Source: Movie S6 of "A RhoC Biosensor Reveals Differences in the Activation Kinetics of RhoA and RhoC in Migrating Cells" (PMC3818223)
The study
The authors built a single-chain FRET biosensor for the GTPase RhoC and used it with an existing RhoA biosensor to compare the activity of the two proteins in living mouse embryonic fibroblasts (MEFs), during edge protrusion and retraction and during macropinocytosis.

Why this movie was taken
It shows a MEF expressing the RhoC biosensor, on fibronectin-coated glass, undergoing macropinocytosis. Left: FRET/CFP ratio in pseudocolour, colour bar 1 (dark/purple, low RhoC activity) to 1.5 (red/white, high); black appears to be the masked area outside the cell. Right: matching DIC image of the same field. Actin is not labelled. The paper warns that ratios in the outermost 0-3 pixels at the cell edge can contain masking errors. 40X, 2x2 binning; 10 s per frame; the clock (h:min:s) runs from 00:00:00 to 00:16:40, an excerpt (frames 145-245) of a longer recording. Scale bar 10 µm.

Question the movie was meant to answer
Does RhoC activity change in and around a forming macropinocytic vesicle, and if so where and when relative to what DIC shows?

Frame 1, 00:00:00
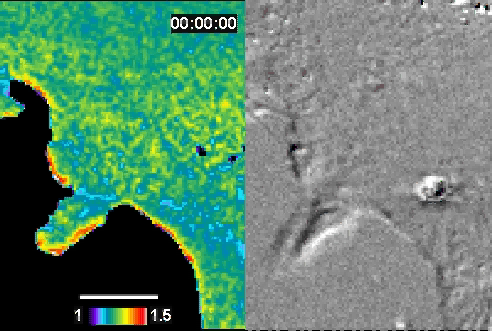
This fibroblast spreads on fibronectin and can drink by macropinocytosis: in other work, actin polymerisation driven largely by Rac and PI3-kinase raises membrane ruffles that fold over, seal and trap fluid in large vesicles. RhoC, a close relative of RhoA, is switched on by GEFs that load GTP and switched off by GAPs. Active RhoC can engage formins and ROCK, promoting actin assembly and myosin contraction, so it could help shape a ruffle, close a cup or handle the new vesicle. The sensor's FRET/CFP ratio reports RhoC activation, and DIC gives the membrane relief against which to time it.

At this moment the cell has extended a blunt lobe several micrometres long from a concave margin, and the strong ridged DIC relief along it suggests a thick or upfolded membrane, probably a ruffle. RhoC activity is intermediate and patchy through the cell body, lower at the lobe's base, and apparently high along its tip and one flank and along parts of the neighbouring margin. Much of that thin rim falls within the error-prone edge pixels, so it is only tentative evidence for local activation. The compact refractile body deeper in the cell could be an earlier vesicle or another organelle, but no distinct RhoC signal surrounds it. No newly forming macropinosome can yet be identified.

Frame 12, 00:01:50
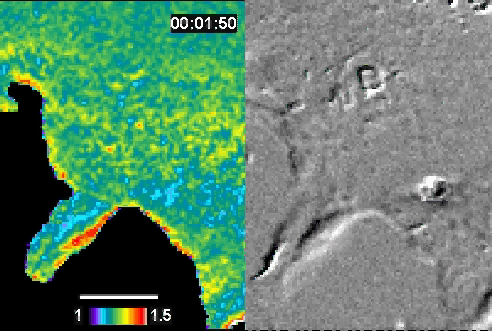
The fibroblast keeps pushing its lobe outward, its tip advancing roughly 4 µm in under two minutes, while RhoC activity becomes more polarised across it. Along the flank facing the concave margin, the active band brightens unevenly, with a brief peak near 00:01:10, and by 00:01:50 it reaches inward beyond the error-prone outer pixels. It lies along the raised DIC ridge, which is present throughout, strengthening the case for local RhoC activation in a ruffle, although fast membrane movement between channel exposures could add to the ratio. The opposite flank stays low in RhoC activity. A sharp new fold has risen beside it by 00:01:50, but in this movie the ratio image runs about 40 s behind the DIC, so the RhoC state of that fold is not yet shown. RhoC is probably supporting actin assembly or contractility on one side of the lobe.

Farther inside the cell, small folds appear from about 00:01:00 and become an angular ring about 3 µm across: possibly a dorsal ruffle or early macropinocytic cup. The flat RhoC background there still reflects the time before the ring formed, so it says nothing yet about RhoC in this ruffle, and closure is not evident.

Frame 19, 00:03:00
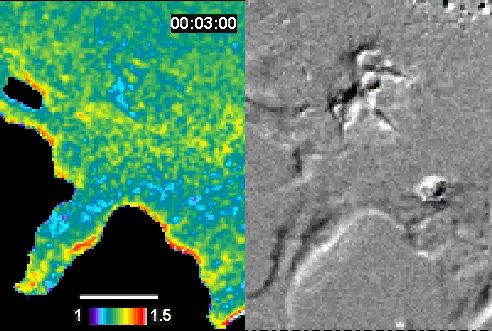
The fibroblast is expanding its dorsal folding: the small angular ring branches into a tangle of tall folds roughly 10 µm across, growing fastest after about 00:02:20. This fits actin-driven ruffling that could fold into a macropinocytic cup, although the small pocket at its centre is not yet a convincing sealed vesicle. The ratio image trails the DIC by about 40 s: the ring seen in DIC by 00:01:50 leaves its outline in the ratio only around 00:02:30. It does so as a small patch of slightly lower ratio that persists, beside a modestly higher zone at the ruffle's lower flank. RhoC is therefore not raised within the early ruffle, and its response to the fastest fold growth is not yet shown. RhoC may be locally dampened there, but tall folds also lower the ratio in the authors' RhoA movie, so thickness or movement could contribute.

The lobe advances about 2 µm more as its sharp outer fold flattens. The outer flank stays low in RhoC apart from a thin spot within the error-prone edge, so that fold rose without a comparable RhoC signal. RhoC activity on the inner flank weakens by 00:02:10, then concentrates into a shorter mid-flank band, and the tip becomes more active after 00:02:40. Elsewhere, a marginal notch becomes enclosed, probably by a thin bridging protrusion, though mask thresholding may exaggerate it; this need not be a macropinosome.

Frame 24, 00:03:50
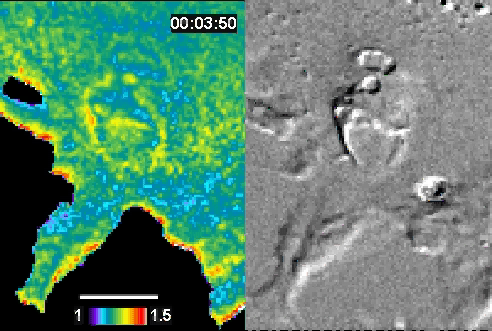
The fibroblast is reshaping its tangled ruffle into rounded compartments, and RhoC switches on along the new walls. After 00:03:10 a curved fold sweeps out from the tangle to outline a basin about 7 µm across, probably a macropinocytic cup. Beside it, the upper folds round into an oval and the central pocket into a bead about 2 µm wide, both candidate vesicles, though DIC cannot prove they have sealed.

DIC shows the first side wall from about 00:03:00 and the basin's whole outline by 00:03:20; in the ratio image, which trails by about 40 s, distinct arcs of higher RhoC activity appear around 00:03:40. By 00:03:50 they match both side walls and the ridge crossing between them as DIC showed them at about 00:03:10. Once the two images are matched, RhoC rises as the walls sweep out, with no clear delay. RhoC may therefore promote actin assembly or contraction that builds the cup wall, although it does not mark the earlier folding and wall movement between exposures could add to the ratio. A small high spot also sits on the bead from about 00:03:10, while the upper oval lies in a low-activity zone, so the signal is selective.

The lobe's tip creeps forward about 1 µm while its flank activity fluctuates without a clear trend.

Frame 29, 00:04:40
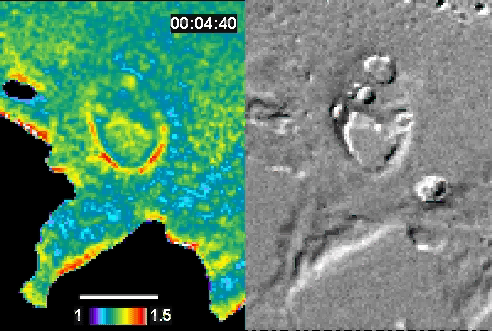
The fibroblast now surrounds its large cup with a nearly continuous cuff of active RhoC. At 00:03:50 RhoC was active mainly along the two side walls. Over the next 20 s the arcs extend around the lower end and join, and by 00:04:10 they form a U about 10 µm across that then persists, strongest at the lower corners. Allowing for the 40 s by which the ratio trails, the U joins up just as DIC first shows the cup's thin lower outline, near 00:03:30, so RhoC activation accompanies the wall's completion around the base. The cuff lies about 1-2 µm outside the sharp edge of the cup, in the surrounding cytoplasm and fold rather than on the lumen. Such a steady band is hard to blame on movement between exposures alone. RhoC probably drives actomyosin tightening or formin-based assembly around the wall, though the upper end lacks a comparable band and sealing is unproven. The ridge crossing the cup loses its distinct RhoC line, leaving diffuse intermediate activity.

The upper oval rounds into a sphere roughly 4 µm across in DIC, probably a macropinosome, and no RhoC ring has appeared around it so far.

The lobe's tip stalls, while its RhoC-active flank spreads into the concave margin by about 2 µm.

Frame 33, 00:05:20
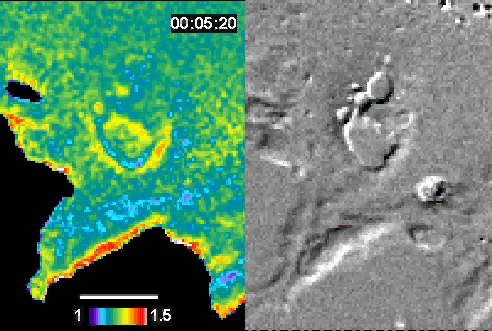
The fibroblast is starting to turn down RhoC around its large cup while the cup keeps its shape. The cuff holds until about 00:05:00, then its peaks fade, more at the lower end and on the side facing the lobe's outer flank. Because the ratio image trails by about 40 s, this matches the cup as DIC showed it around 00:04:20-00:04:40, with ragged folds still along its upper side, so the decline begins before the cup looks closed. A lower-activity strip sharpens just inside the lower wall, separating the cuff from a modestly higher zone over the cup. GAPs may be switching RhoC off as the wall's work ends, or active RhoC may be dispersing; fluid-filled geometry could contribute to this banding. Sealing remains unproven.

The probable macropinosome above loses its round shape and draws down onto the neighbouring bead, touching it by 00:05:10 with a thin tail trailing behind. This could precede fusion, but separate outlines remain. The ratio image does not yet cover the contact; it shows only that the vesicle rounded up beforehand without a clear RhoC ring.

At the lobe, the RhoC-active band extends along nearly the whole flank by 00:05:00 as its ridge thickens, while the tip retreats slightly. The margin between notch and enclosed gap advances about 3 µm; its active rim mostly lies in error-prone edge pixels.

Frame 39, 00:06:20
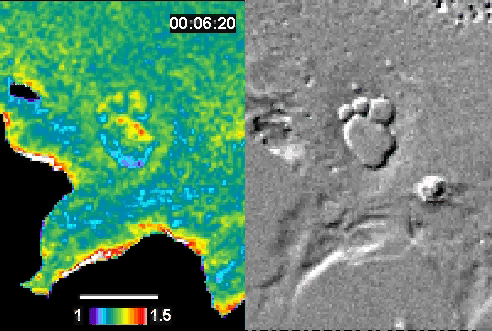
The fibroblast has probably completed its large macropinosome, and the RhoC cuff around it shuts down on the way. By about 00:05:50 the ragged folds on the cup's upper side have gone in DIC, leaving a continuous smooth outline 6-7 µm across, the best evidence yet for sealing. The cuff fades first at the lower end and along the wall facing the lobe and persists longest on the opposite side, where only a faint remnant is left by 00:06:20. As the ratio image trails by about 40 s, that remnant belongs with the cup as DIC showed it near 00:05:40, so most of the cuff is lost before the outline becomes smooth. RhoC activity therefore spans the building and steadying of the cup wall and declines before or during probable closure. This agrees with a review reporting RhoC activation at circular ruffles before macropinosome closure (PMC4179697). GAPs may inactivate it.

Three smaller vesicles round up against the large one, keeping separate outlines, so the contact noted earlier has not led to fusion, and no RhoC ring marks it. The high upper band and low lower crescent left over the large vesicle may partly reflect its thickness or channel offset.

Meanwhile, the margin near the notch advances about 1 µm with thickening ruffles and a stronger RhoC rim, while the lobe's flank ridge splits into several folds and stays RhoC-active.

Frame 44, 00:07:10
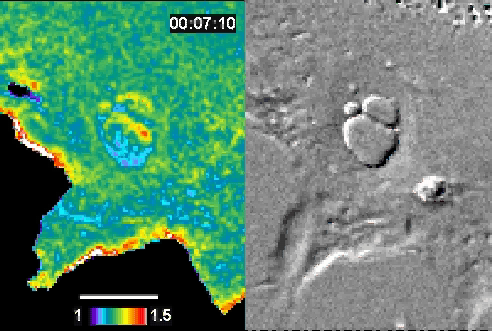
The fibroblast's vesicles begin to fuse: between 00:06:20 and 00:06:40 the wall between the middle and largest of the three small vesicles disappears in DIC, leaving one compartment nearly 5 µm across. The third small vesicle and the large macropinosome keep separate outlines. In other cells, homotypic macropinosome fusion is blocked when class III PI3-kinase inhibition keeps the tether EEA1 off the membrane (PMC4179697). The ratio image shows the same merger only at about 00:07:10, when two separate high arcs become one, as expected from its 40 s delay. No RhoC ring appears at that point, and the large vesicle's cuff fades out without returning, so RhoC activation fits cup building better than later handling. The fused vesicle shows a higher-ratio arc above and a lower zone below, repeating the large vesicle's polarity; this favours an optical or channel-offset effect over real RhoC domains.

The margin near the notch stops advancing and retreats about 1-2 µm as its ruffles flatten, while its RhoC rim stays high, possibly supporting contraction there. The lobe's tip withdraws slightly and a broad fold rises along its outer flank, with no RhoC rise there so far.

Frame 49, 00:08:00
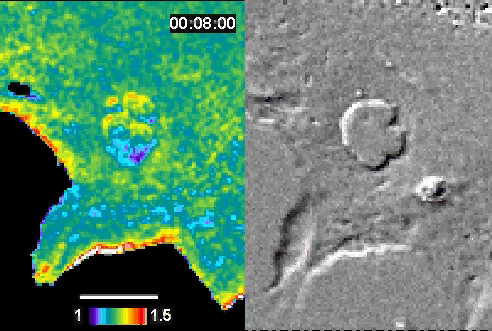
The fibroblast consolidates its macropinosomes into one large compartment through successive homotypic fusions. The partitions hold until about 00:07:30. The wall between the two larger vesicles is then lost around 00:07:40, and the smallest vesicle's outline disappears by 00:08:00, leaving a vacuole 8-9 µm across. Its scalloped far wall probably reflects surplus membrane: joined spheres have more surface than one sphere of the same volume needs, and this takes time to relax or be recycled.

RhoC forms no continuous ring around the clustered vesicles before these fusions. The ratio image still shows three separate compartments at 00:08:00 because it trails the DIC by about 40 s, so it does not yet report RhoC at the moments of fusion. Each compartment has its own high upper arc, and the largest also a low lower patch; this shared polarity keeps them doubtful as RhoC domains.

At the margin near the notch, ruffles flatten and the RhoC rim weakens, consistent with activity subsiding after the retreat. The lobe's tip withdraws by less than a micrometre, while its inner flank stays RhoC-active and the outer fold sharpens without a comparable rise.

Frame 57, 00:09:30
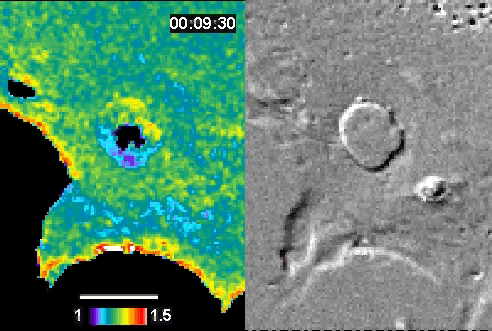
The fibroblast's fused macropinosome relaxes towards a single smooth vacuole, its outline staying about 8-9 µm across. The lower scallops smooth out by about 00:09:00, but the deep cleft in the far wall, probably a remnant of the fusion sites, shrinks only by 00:09:30. Membrane tension probably drives the rounding, with surplus membrane perhaps removed by tubules too fine to resolve.

The ratio image now catches up with the fusions: its separate compartments merge between about 00:08:20 and 00:08:40, 40 s after DIC. No RhoC cuff appears at that time or during rounding, which strengthens the view that strong activation belongs to the earlier cup wall. A sensor-poor core opens over the vacuole from about 00:08:10 and grows after 00:08:50 to about 4 µm. It is probably masked because the fluid lumen displaces sensor-bearing cytoplasm, so it does not report RhoC inactivation. Ratios over the thin surrounding cytoplasm are correspondingly less trustworthy, including the persistent upper arc and lower crescent.

Beyond the lobe, the cell fills the concave margin's far corner by 1-2 µm from about 00:08:40, turning it into a smooth arc as a thin ridge appears. Moderate RhoC activity broadens there while the flank's strongest segment shortens, suggesting RhoC activation shifts toward the newly protruding margin.

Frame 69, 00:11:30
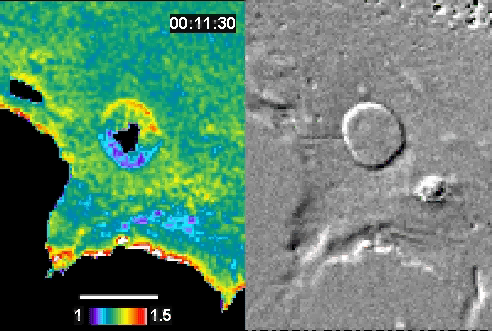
The fibroblast has a resting macropinosome and a busy edge. The vacuole loses its last cleft by about 00:10:30 and stays smooth and nearly round, about 8 µm across, with at most slight shrinkage, so membrane tension has largely smoothed the fusion remnants. No closed RhoC cuff returns. The high upper arc and low lower crescent become crisper, but they keep the same polarity beside the sensor-poor core, so they still cannot be read as RhoC domains.

Along the concave margin, RhoC activity strengthens from about 00:10:10 and spreads away from the lobe as DIC folds thicken and break into short ruffles. A lower-activity strip deepens a few micrometres behind, suggesting RhoC is activated mainly in the ruffling zone. The margin no longer advances, and near the lobe it retreats by up to 1 µm, as does the tip, so my earlier link to protrusion is too narrow: RhoC may drive contraction or ruffling here. A streak inside the lobe coincides with a DIC ridge, beyond the error-prone edge pixels.

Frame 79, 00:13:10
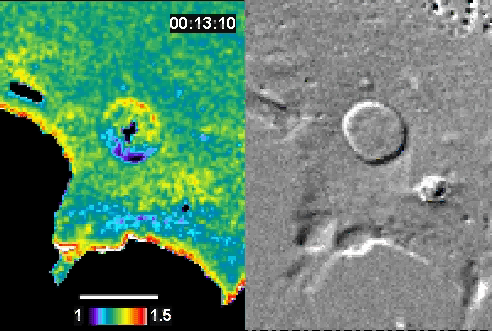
The fibroblast's lobe is now mainly withdrawing while its macropinosome rests. The lobe's outer flank moves inward by about 1 µm, and its tip thins into a narrow tail with straight strands in DIC, probably retraction fibres still attached to fibronectin. RhoC activity stays high where the tail joins the lobe but is low along the tail itself, so RhoC could support contraction at its base, though much of this signal lies near the edge.

Along the concave margin, the broken ruffles gradually settle into a smoother ridge by about 00:12:50. The RhoC rim thins and weakens, first in its part farther from the lobe, while the segment nearer the lobe stays active and retreats by up to 1 µm. This links RhoC to ruffling and retraction here rather than to net protrusion.

The macropinosome remains about 8 µm across, without a new RhoC cuff. Its sensor-poor core shrinks unevenly, perhaps because the vacuole flattens and more cytoplasm lies over it; its opposite arcs remain uninterpretable.

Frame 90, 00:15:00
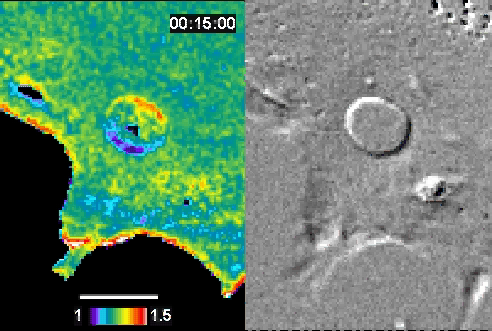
The fibroblast is pulling its lobe and concave margin taut while RhoC stays active along the retracting edge. The lobe's outer flank withdraws by another 1 µm or so, its narrow tail shortens slightly, and DIC strands still trail from it, consistent with lasting adhesion to fibronectin. The step in the concave margin near the lobe retreats by about 1 µm and becomes a smooth arc by 00:15:00, the shape expected if contractile tension dominates between anchored points. RhoC probably supports this through ROCK and myosin, though most of the rim lies in error-prone edge pixels. As the ridge flattens, the low-activity strip behind it fades, so the strip probably belongs to the ruffling state.

The macropinosome moves about 0.8 µm away from the lobe, becoming slightly oval without a RhoC cuff; cytoskeletal pull or motor transport could move it. Its sensor-poor core nearly vanishes by 00:14:20, then returns, so my earlier suggestion that its shrinkage reflected vacuole flattening is weak; near-threshold masking explains it better.

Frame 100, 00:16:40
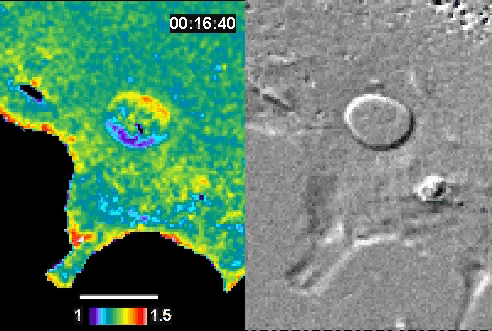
The fibroblast keeps withdrawing its lobe's outer flank, by about 1 µm, while the tail at its tip grows back out by a little over 1 µm. After about 00:15:20 the tail broadens into a blunt paddle, and straight ridges sharpen along it in DIC. It may be re-spreading along a fibronectin-bound track, so it is not just a passive retraction remnant. RhoC activity stays low to intermediate along most of the tail but high at its base, fitting contraction behind a local protrusion. The concave margin's rim weakens nearest the tail only at the end, possibly just a fluctuation. The low-activity strip behind this smooth margin is now shallow, close to its depth before the ruffles broke up the edge, which fits a strip that deepens with ruffling.

The macropinosome shifts slightly farther from the lobe and stretches to about 8.3 by 6.5 µm with almost no change in projected area, so it is probably being pulled by the cytoskeleton rather than swelling. Its area is about a sixth smaller than just after fusion, probably through slow loss of fluid and membrane, although a change in height could also explain this. In this cell, once the 40 s delay of the ratio image is allowed for, RhoC's cuff rose with the cup wall, persisted while the wall steadied and had mostly faded before the outline smoothed; no closed cuff returns during fusion, rounding or this later movement.

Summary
This fibroblast built, probably sealed and merged macropinosomes while remodelling a nearby lobe. The ratio image runs about 40 s behind the DIC: cell-edge movements and all three vesicle fusions appear in it that much later, so times must be matched before ordering events. From about 00:01:00 (DIC), small folds inside the cell grew into a tangled ruffle, presumably actin-driven, whose walls outlined a cup about 7 µm across by 00:03:20. RhoC became active along these walls in the ratio image from about 00:03:40, matching DIC near 00:03:00 as the first wall swept out, and the arcs joined into a U-shaped cuff just outside the cup by 00:04:10. The cuff weakened after 00:05:00 and was reduced to a faint remnant by 00:06:20, matching DIC at 00:05:40, just before the cup's outline became smooth. GAPs may have inactivated RhoC, which had probably supported actin assembly or contraction around the wall. Neighbouring vesicles then fused with one another and with the large one (DIC 00:06:20-00:08:00), leaving a vacuole 8-9 µm across that rounded by about 00:10:30, lost about a sixth of its projected area by 00:15:00 and shifted away from the lobe. Meanwhile the lobe advanced until about 00:04:00, then mostly withdrew. RhoC stayed active along its inner flank and concave margin through protrusion, ruffling and retraction.

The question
Yes, for where and roughly when. RhoC activity rises around the forming vesicle, in a cuff about 1-2 µm outside the cup's sharp edge. Read straight off the clock, the arcs (00:03:40) seem to follow the wall and the cuff (until 00:06:20) to outlast smoothing of the cup (00:05:50). After the 40 s delay is removed, the arcs rise as the walls appear, the U joins as the lower outline appears, and most of the cuff is gone before the outline becomes smooth. This agrees with a review reporting RhoC activation at circular ruffles before closure, with a RhoA burst after it (PMC4179697). No closed cuff returns during fusion, rounding or movement. Activation is selective: a neighbouring vesicle rounds without a clear ring. DIC cannot fix the moment of sealing, and this is one large cup in one cell. The opposed high and low arcs over the vacuole are probably optical or offset effects, because every vesicle's high side faces the same way. The movie cannot show whether RhoC is required.

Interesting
1. Macropinosomes fused without a visible RhoC ring (DIC 00:06:20-00:08:00, ratio to 00:08:40), so fusion may rely on other machinery; elsewhere it needs class III PI3-kinase and is blocked when EEA1 cannot be recruited (PMC4179697). The loss of partitions is convincing; the absence of RhoC is less so, because ratios over vacuoles are unreliable. Imaging labelled membrane and a fluid dye in 3D, with EEA1 or RhoC depletion, would test this.

2. The lobe's folds differed: the inner flank stayed RhoC-active, while the outer flank raised folds without a comparable signal (00:01:50-00:03:00, 00:07:10-00:08:00). Localised GEFs or adhesions could set this asymmetry. I am moderately confident, given edge errors. A non-binding sensor control and GEF or paxillin imaging would help.

3. A low-activity strip lay behind the concave margin, deepening with the ruffles to its lowest near 00:12:30 and becoming shallow again as the edge smoothed. GAPs might confine RhoC to the rim during ruffling, or thickness might lower the ratio. I am fairly sure of the strip and its timing, not its cause. The control sensor, a volume marker and GAP depletion could separate these.

